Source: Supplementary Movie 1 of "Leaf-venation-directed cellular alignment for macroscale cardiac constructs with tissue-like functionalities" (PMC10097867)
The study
The authors mix cells with fibrin hydrogel and seed them into silicone (PDMS) microchannels patterned after leaf veins, with one wide primary channel and many narrower branch channels. In the leaf-venation-directed (LVD) condition the PDMS is treated so that cells and gel do not stick to it; control channels lack this treatment. They then test the structure and function of the resulting tissues.

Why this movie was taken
It is part of the functional tests on neonatal rat cardiomyocytes. It shows the primary-channel region of an LVD tissue after 5 days of culture; companion movies show a branch-channel region and the controls. Cells are loaded with the calcium dye Fluo-8 AM (green, brighter when calcium rises). Single panel, fluorescence, sCMOS camera; the methods give 50 frames per second, but no clock is printed and many frames in the file are repeats, so playback timing is unsure. Scale bar 400 µm.

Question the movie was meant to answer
Does the calcium signal change over time in the primary-channel region, and how do any changes at different places compare in timing?

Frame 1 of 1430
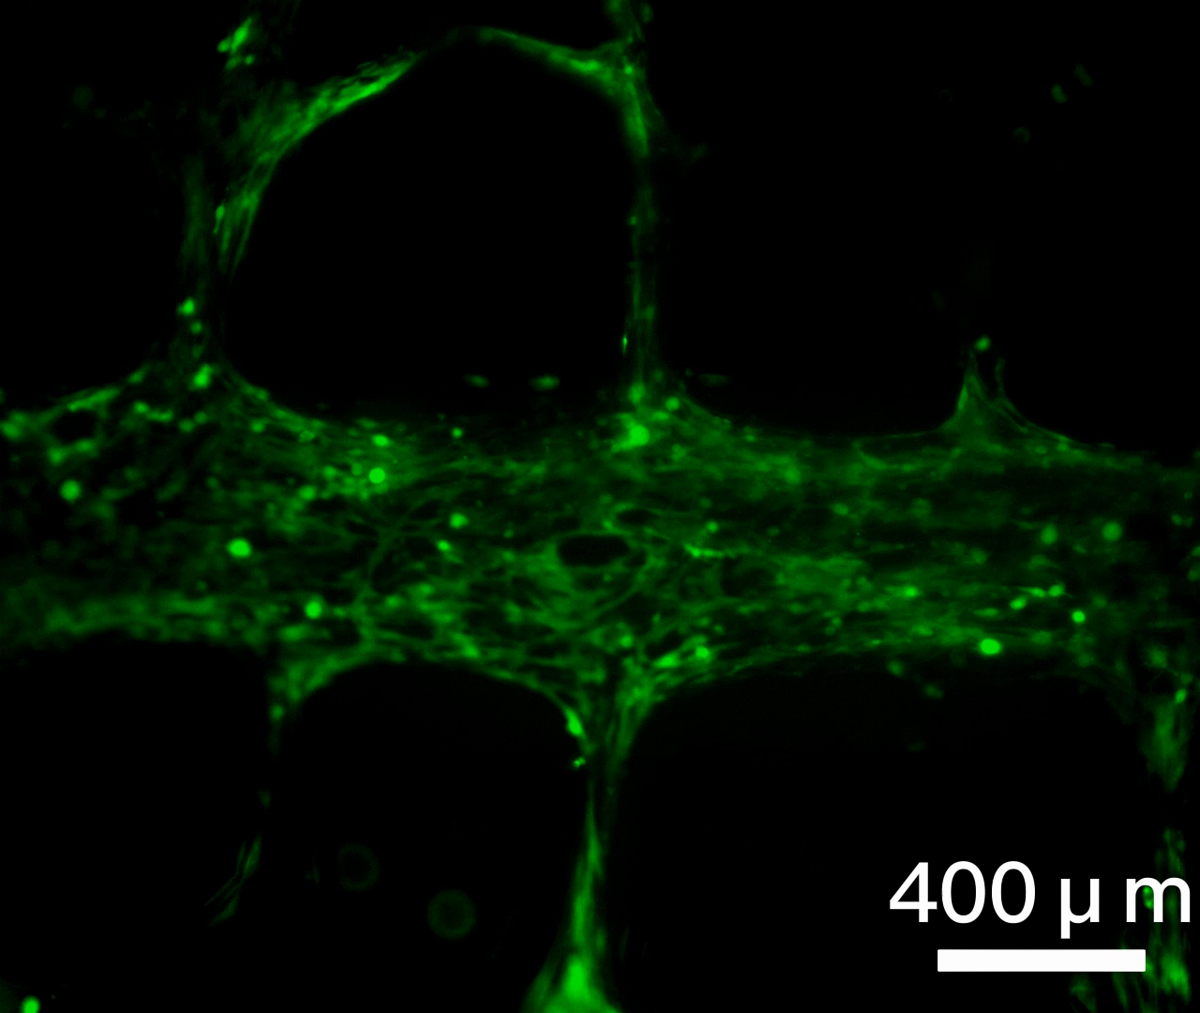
Neonatal rat heart cells have built a connected strip of muscle about half a millimetre wide, with thinner cords leaving it at the branch points. Within the strip many cells are elongated along the channel, and near each junction they fan into the branch. The smooth concave edges between branches suggest that the cells have pulled the fibrin inward, as expected if the gel is free to slide from the treated PDMS. The network is imperfect: holes interrupt the strip, and one upper branch is only a short stump.

In cardiomyocytes generally, an action potential opens L-type calcium channels, the entering calcium triggers ryanodine receptors to release more from the sarcoplasmic reticulum, and contraction follows; SERCA and the sodium–calcium exchanger then clear it. Gap junctions pass the excitation on, so timing across the strip will test how well the cells are coupled.

Fluo-8 is bright along the fibres of the strip, the upper arch and the lower branch, so the muscle may already be part-way through a beat. One frame cannot establish that, because brightness also depends on dye loading and tissue thickness. The scattered round, very bright cells are probably dying or calcium-overloaded, and so poor guides to beating; fibroblasts may also contribute to the labelled network.

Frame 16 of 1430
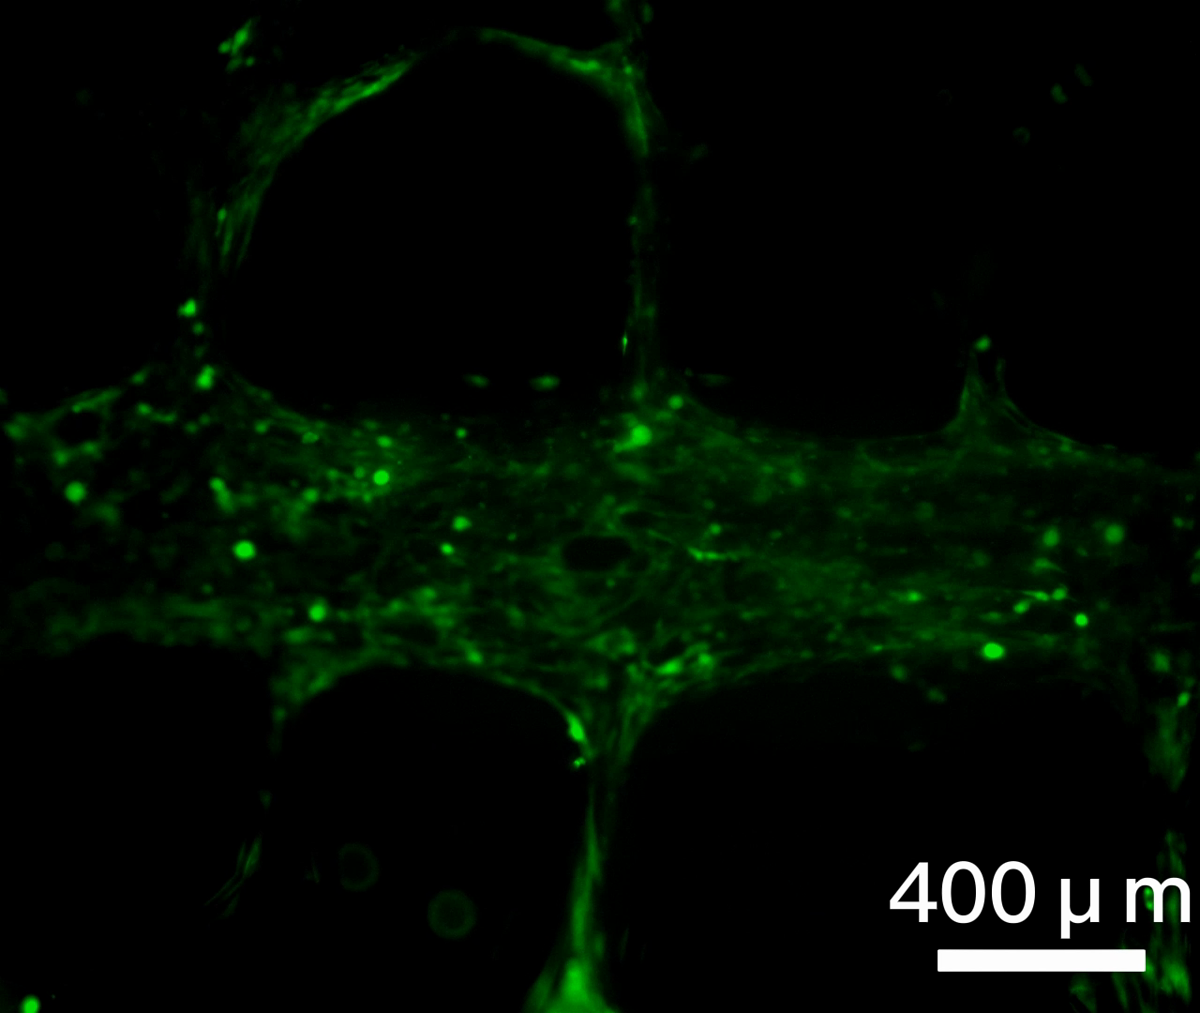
The cardiomyocytes are clearing calcium from their cytosol, so this is the falling phase of a calcium transient. Fluo-8 dims across the strip, the arch and the other branches, stepwise at about frames 10 and 16. SERCA pumping and sodium–calcium exchange are the likely causes. The left limb of the arch loses about half of its signal, the central strip a third and the lower branch a quarter, so the branches are not alike; a higher dye background or slower clearance could explain the lower branch.

Some round bright cells barely dim, which argues against bleaching or a lamp change and fits cells that are not taking part in the beat. Left, central and right parts of the strip fall together with no visible front, which fits electrical coupling through gap junctions, but a decay sampled this sparsely cannot show where excitation began.

The muscle also moves: cells at both ends of the strip shift about 7–10 µm, away from the arch and slightly rightward, and the lower branch shifts about 5 µm, while flattened cells lying free above the strip stay still. Movement while calcium falls is most easily read as relaxation.

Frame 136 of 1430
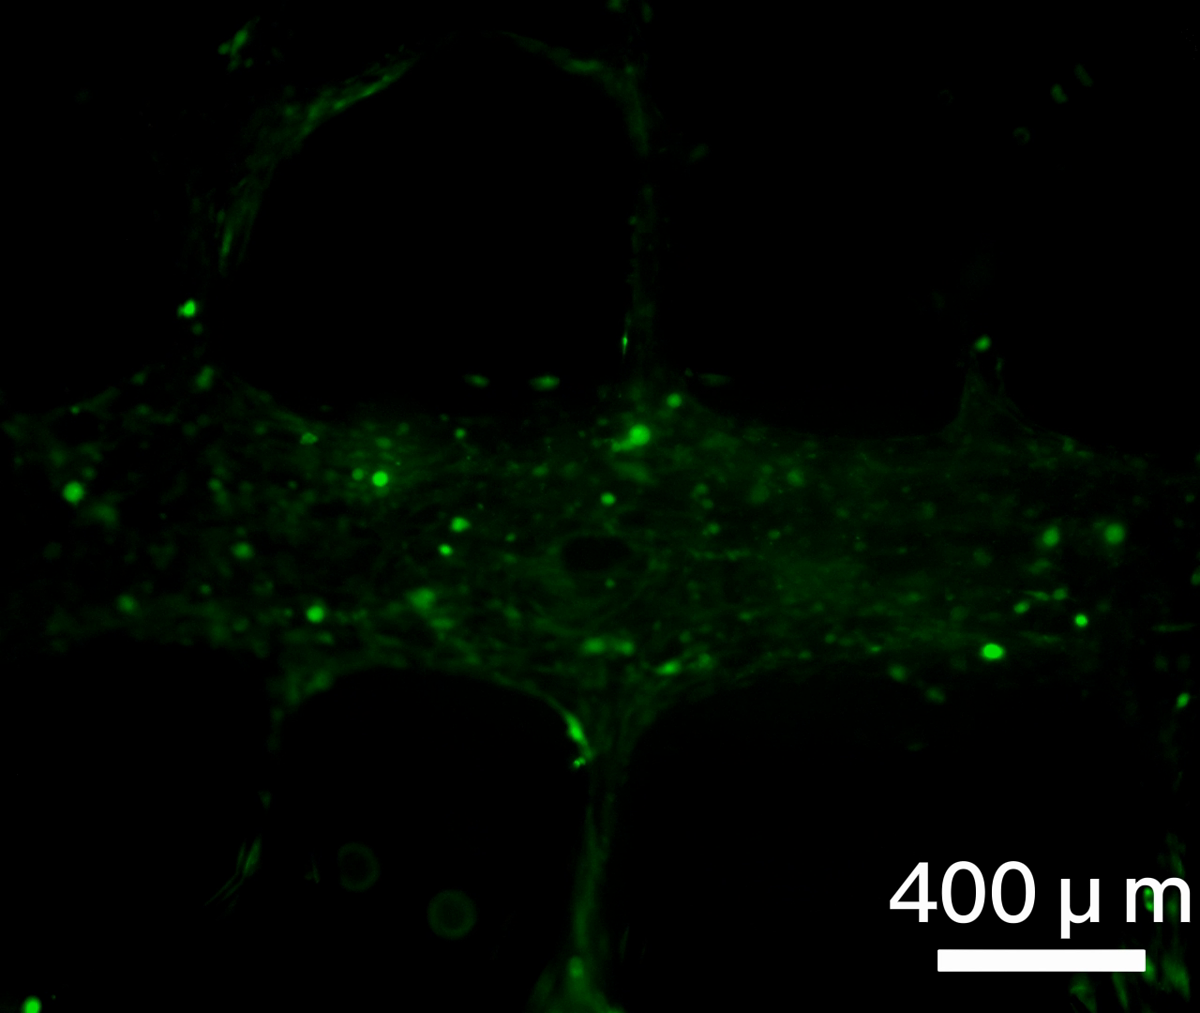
The cardiomyocytes finish clearing calcium and settle into diastole, with no new tissue-wide beat. Fluo-8 falls steeply at first, then levels off near a low baseline by about frame 100. This is the shape expected if SERCA and sodium–calcium exchange slow as cytosolic calcium nears rest, though the uncertain playback timing rules out a rate. The strip and the left arch limb recover first; at frame 43 they keep about 7% of their opening excess, while the right arch limb and right-edge tissue keep about 15% and the lower branch nearly 30%. All of them had been raised together, so the branches probably shared the beat, but recovery differs from place to place. The strip settles by only a few more micrometres, whereas the lower branch recoils about 8 µm, so it also relaxes later.

Some cells do not follow the group. A small cell just above the central hole brightens around frames 52–58, fades, and brightens again from 130, and a cluster in the upper-left branch brightens around 52–58, all while the muscle rests. These are probably spontaneous calcium releases in poorly coupled or non-muscle cells, and they recruit no visible neighbours. A round bright cell in the left strip stays bright until about frame 43 and only then fades, long after the muscle, so it clears calcium much more slowly.

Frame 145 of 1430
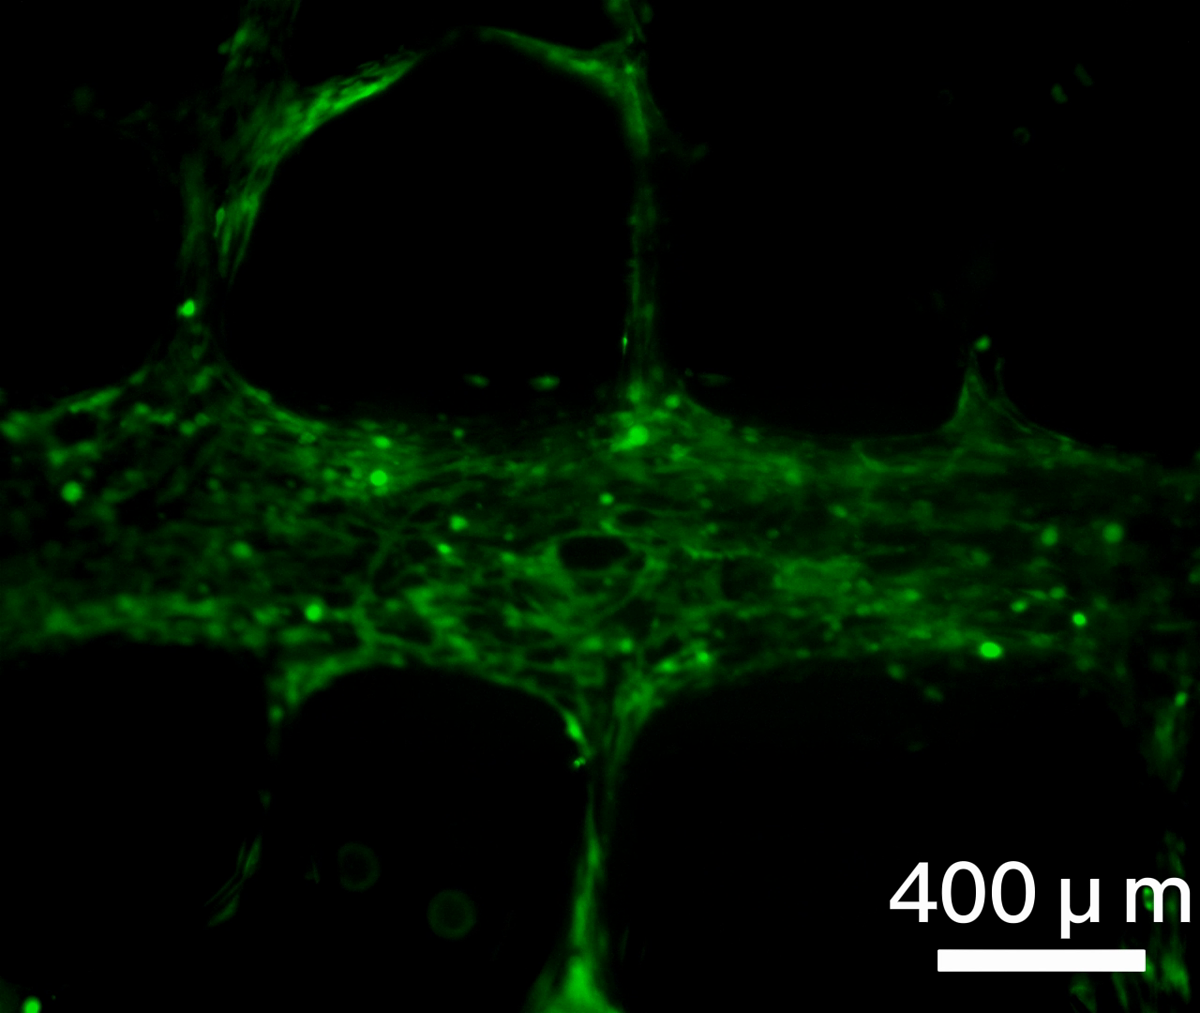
The cardiomyocytes fire a new beat: calcium floods their cytosol across the whole strip, and Fluo-8 rises within nine frames, whereas the previous decay stretched over many tens. This asymmetry is typical of heart muscle, where an action potential opens L-type channels and ryanodine receptors almost at once, but pumps clear calcium slowly.

The strip, both sides of the upper arch, the stump, the lower branch and the tissue at the right edge are all raised, so branch cells share the beat, but not equally. The left and central strip and the left arch limb are back at about their opening level or above, the lower branch and stump have regained about 70% and the right-edge tissue only about 60%. Excitation may therefore run from left to right, although slower calcium release at the right would look the same. Most round bright cells and the cells lying free beside the strip barely change, which argues against a lamp or exposure change. Gap-junction conduction is the likely link; at the roughly 15 cm/s measured in paced neonatal rat monolayers (PMC10920281), excitation would cross this 2.3 mm field within one 20 ms camera exposure.

Cells have shifted only a few micrometres, probably because calcium rises before most of the shortening.

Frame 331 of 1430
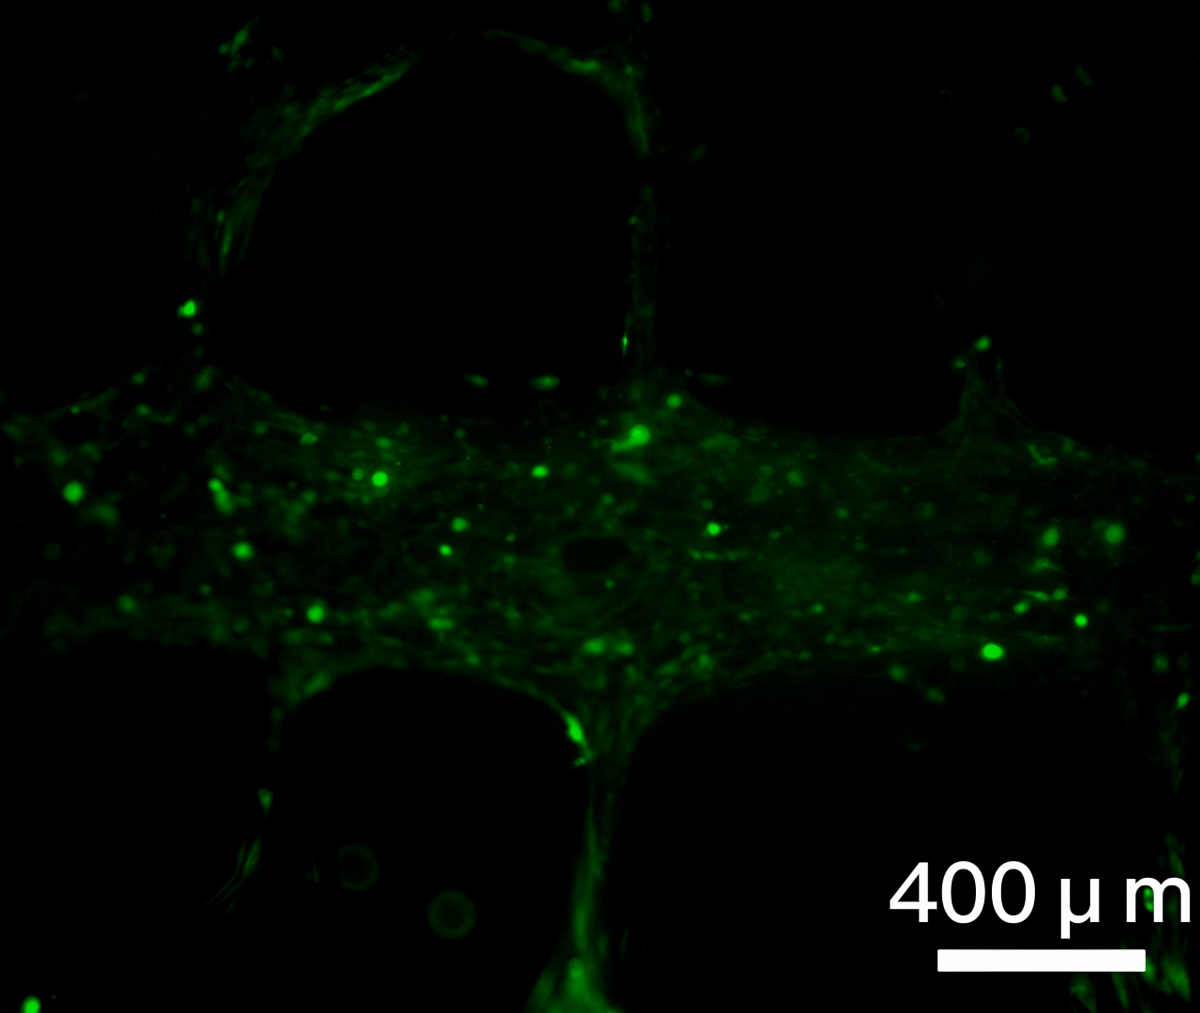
The cardiomyocytes complete the previous beat and then fire two more in quick succession. Fluo-8 peaks near frame 151, falls to 208, rises at 217, falls only to 259, and rises again from 265 to a peak near 274 before it is low at 331. The second new beat starts with about an eighth of a full transient still uncleared. Both reach nearly the earlier peak, so the sarcoplasmic reticulum had probably refilled enough for full release.

The beats start about 72 and 53 frames apart, after more than 130 quiet frames earlier. Each image is repeated evenly for six to nine frames, so pacing has really quickened.

The order also changes. At 217 the arch has completed about 95% of its rise, the central strip 75%, and the lower branch and right edge only half; at 265 the values are about 75, 49 and 26–29%. At 145 the lower branch had kept pace with the strip. These two beats therefore probably enter from the arch side, from a second pacemaker focus or a wave returning from beyond the field.

Single cells keep their own timing. An elongated cell below and left of the central hole lights after the first beat and stays bright through the second. Another, above and left of the hole, lights around 280 and stays bright. The upper-left cluster lights after the first beat but not after the second. All recruit no visible neighbours.

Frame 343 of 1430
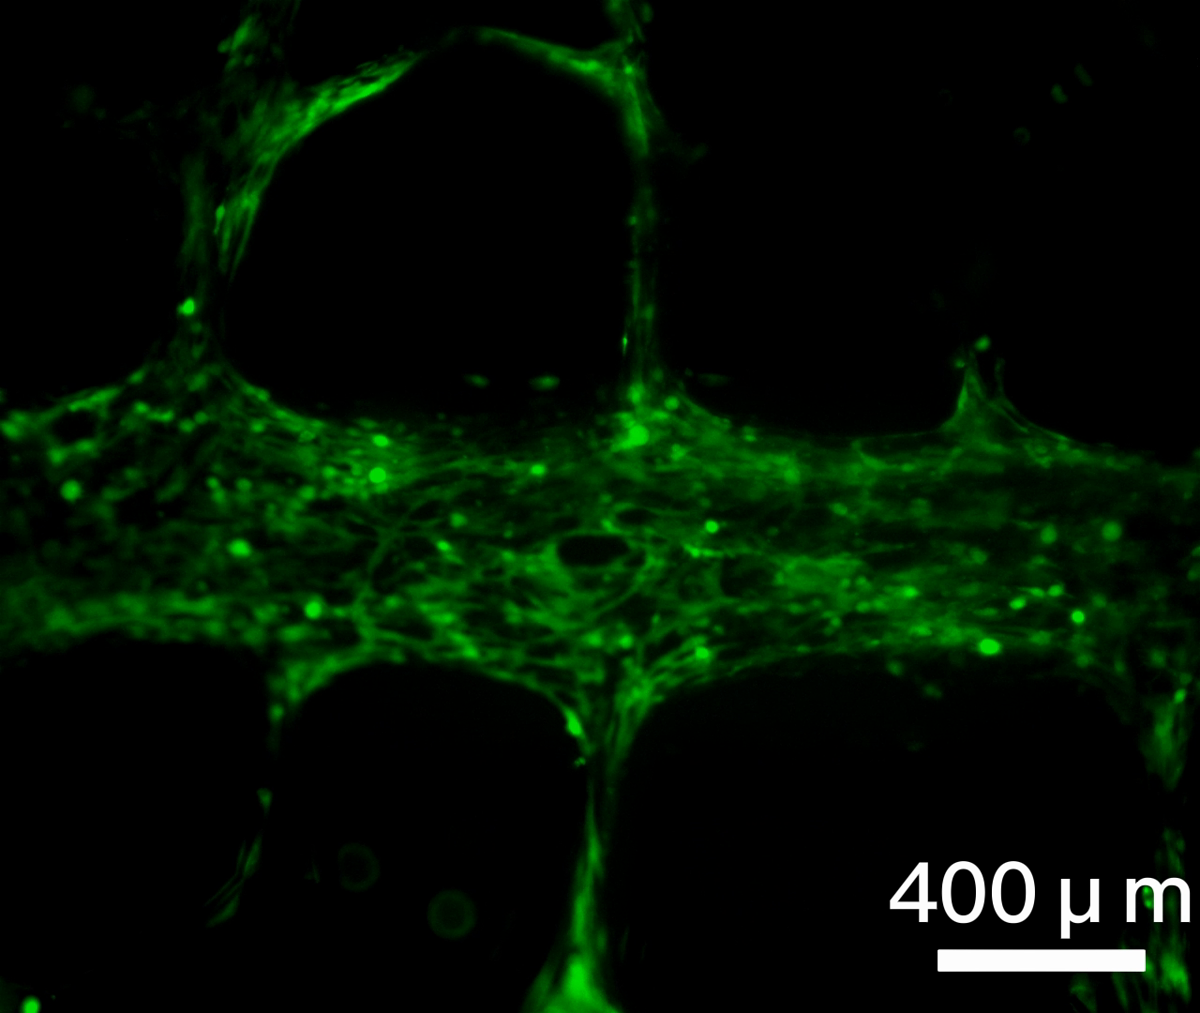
The cardiomyocytes fire a fifth beat, counting the one under way at the start, and the rise is caught midway. By frame 337 Fluo-8 has completed about 75–85% of its rise in the arch, 55–60% in the left and central strip, 45% in the right strip and stump, and about 40% in the right-edge tissue and lower branch; all are near full height at 343. Excitation again seems to come from the arch side, as in the two beats before, and any delay is short compared with the upstroke. Slower release at the right edge could exaggerate the order, but the lower branch kept pace with the strip at 145, so its lag now is better explained by a different route of excitation. Gap-junction coupling remains the likely link, and cells all around the central hole join in, so this gap causes no visible block.

Calcium also leads movement. At 337 the strip cells have shifted only 2–4 µm; by 343 many have moved 6–11 µm, while cells lying free above the strip stay put. This fits excitation–contraction coupling, with calcium binding troponin before the myofilaments shorten, and makes contraction the best reading of this shift.

The beat starts about 71 frames after the previous one, so the run of closely spaced beats continues.

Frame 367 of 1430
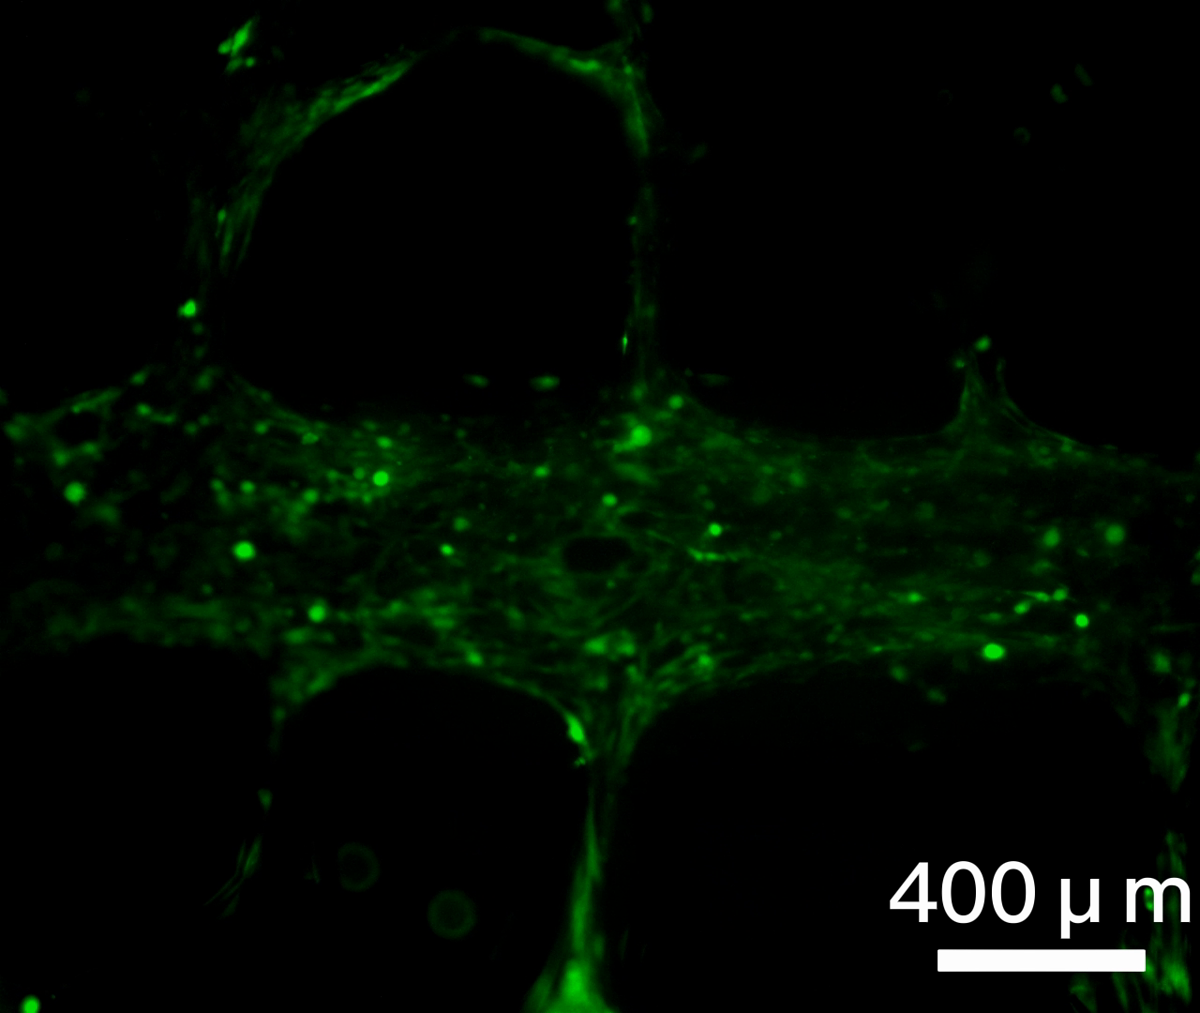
The cardiomyocytes end their fifth calcium transient and clear cytosolic calcium, probably through SERCA and sodium–calcium exchange. Recovery runs in an order. By frame 352 the left arch limb and the left and central strip have lost about a quarter of their rise, while the right-edge tissue and lower branch are only now at their peak. By 367 the strip and left arch limb keep about a quarter, the right arch limb over a third, and the right edge and lower branch over half. This lag is larger than the delay at onset, so these regions probably also clear calcium more slowly, or have broader action potentials, as well as starting late.

Motion lags again: strip cells shift back about 9–10 µm, nearly all of it after 352, when calcium is already falling, while cells lying free above the strip stay put. Relaxation is the likely reading, since myofilaments release tension after calcium leaves troponin.

Some cells run against the group. The small cell just above the central hole brightens between 358 and 367, as the muscle dims. It has also lit in mid-diastole and just before beats, so it keeps no fixed phase and is best read as releasing calcium independently. The upper-left cluster brightens at 352, just after the upstroke, and stays bright, which fits a delayed response to the beat.

